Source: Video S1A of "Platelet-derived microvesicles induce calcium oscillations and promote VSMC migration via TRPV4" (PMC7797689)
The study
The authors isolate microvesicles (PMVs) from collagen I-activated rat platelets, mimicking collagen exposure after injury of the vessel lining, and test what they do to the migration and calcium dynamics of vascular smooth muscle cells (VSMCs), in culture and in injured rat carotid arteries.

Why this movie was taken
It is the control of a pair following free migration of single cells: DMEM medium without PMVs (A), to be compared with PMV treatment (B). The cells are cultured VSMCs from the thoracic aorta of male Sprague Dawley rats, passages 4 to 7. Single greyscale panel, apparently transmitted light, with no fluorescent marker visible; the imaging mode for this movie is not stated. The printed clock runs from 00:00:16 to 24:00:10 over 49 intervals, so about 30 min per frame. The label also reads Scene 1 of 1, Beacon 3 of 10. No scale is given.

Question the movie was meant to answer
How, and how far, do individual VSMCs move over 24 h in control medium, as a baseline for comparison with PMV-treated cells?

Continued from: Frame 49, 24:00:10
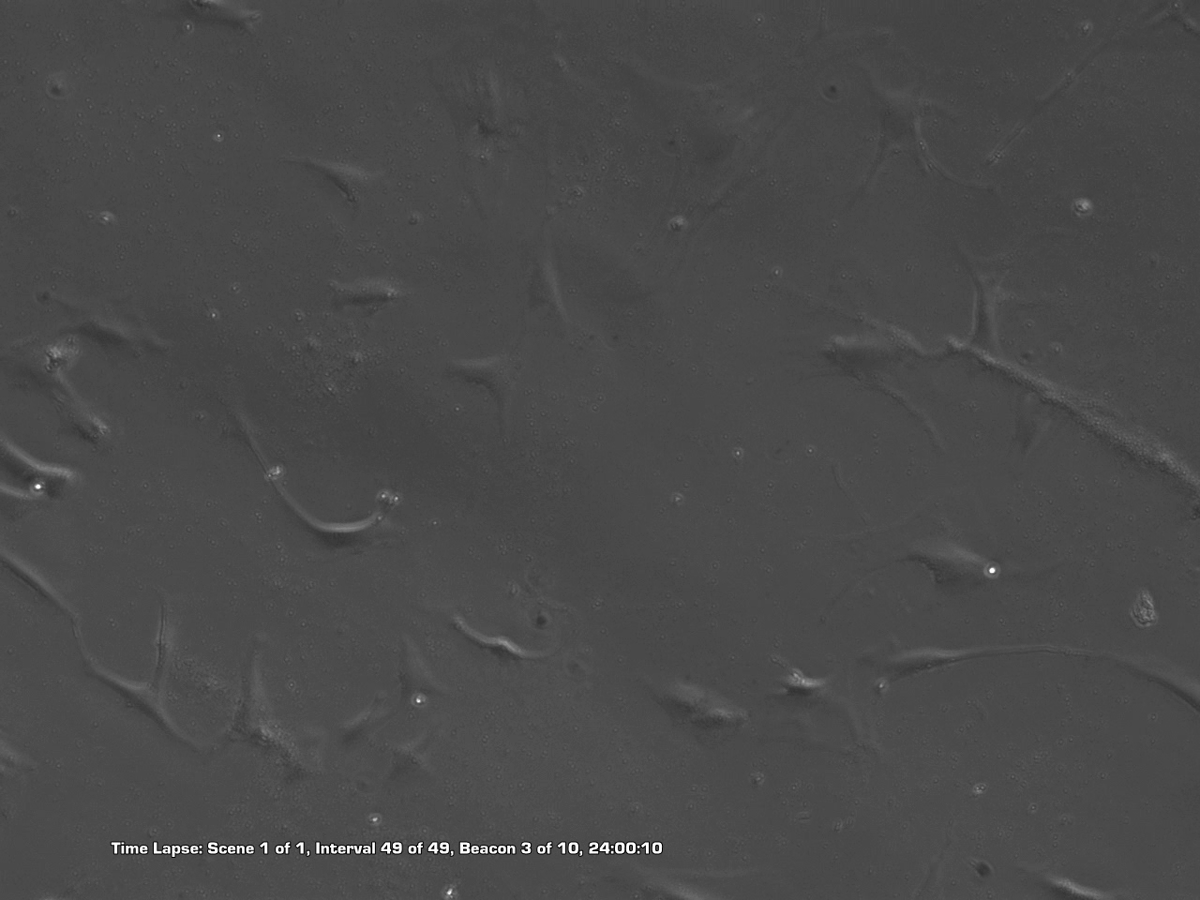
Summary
VSMCs crawl by protruding, anchoring and then pulling with myosin II until the weaker adhesions yield (known from other work; no molecule is visible here). The cells first mostly reshaped their edges (00:00–01:00). One VSMC probably divided by 03:00, and its presumed daughters separated by 04:30. The clearest front and rear belonged to the long left-edge cell, which crawled out of the field by about 07:30; the bottom-right corner cell left by 16:00. From 08:00, tails released and axes turned repeatedly. The centre-left cell held its tail anchor past 12:00, lost it by 13:00, then moved a little over half its tip-to-tip length by 24:00 and ended as an uneven arch. The mid-field cell dropped tails at about 11:00 and 16:00, repolarising after each while its body kept moving. Many other cells, including the crescent and several flat upper cells, stayed nearly in place. Granular carpets gathered beside some cells from 13:00, and one was drawn into a cord. Contacts were brief or lasting: the far-right pair met again by 13:30, faded from view at 19:00–19:30, and was joined by a cord at the end. Probably no end dominated for long in most cells, so activity exceeded travel.

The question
Partly answered. In control medium, individual VSMCs moved slowly and intermittently, and most that could be followed shifted about a cell length or less. The exceptions matter: the mid-field cell, followed as one cell throughout, ended roughly two spindle lengths away (about 0.1 spindle length per hour), and its net shift was nearly nine-tenths of its sampled path, first down the field and then left. Coarse sampling makes that path a minimum. The crescent cell, in contrast, ended where it began. The left-edge cell crawled out by 07:30 and the bottom-right cell by 16:00. Without a scale, there is no speed in micrometres per hour. Half-hour sampling, faint cells and departures limit tracking. One field gives a qualitative baseline and says nothing about PMV effects.

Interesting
1. Fine granules settled over the whole field in the first five hours, then gathered locally in abrupt bouts: beside the angular cell at right (from 13:00, about threefold by 15:00), near the centre-left cell's old path (from 16:00) and at lower left (by 20:00). The patches are broader than any visible process and persist for hours, so cell residue (retraction fibres, migrasomes) is unlikely to explain them alone, though moving cells did leave narrow strands. They may be particles caught in matrix the cells pull on. The gathering is clear, its cause a guess; the paired PMV movie shows no such carpets, but it is another single field. Test with fibronectin and membrane labels, and with added beads.

2. The mid-field cell repeatedly lost its tail and rebuilt its axis, yet rarely backtracked. Directional memory or substrate guidance might outlast a lost polarity, but one cell could do this by chance. Confidence is low. Test with many tracks, turning angles, labelled actin and adhesions, and uniform substrates.

3. The far-right pair's bridge faded at 19:00–19:30 and then recovered into a thick cord by 23:30, while the granular strip nearby narrowed about fourfold between 15:00 and 21:00. Contacts and matrix might share tension and restrain migration. The shape changes are clear; coupling is a guess, and the bridge may have broken and reformed. Test by staining N-cadherin and connexin 43, dye transfer, traction imaging and laser-cutting the bridge and the strip.

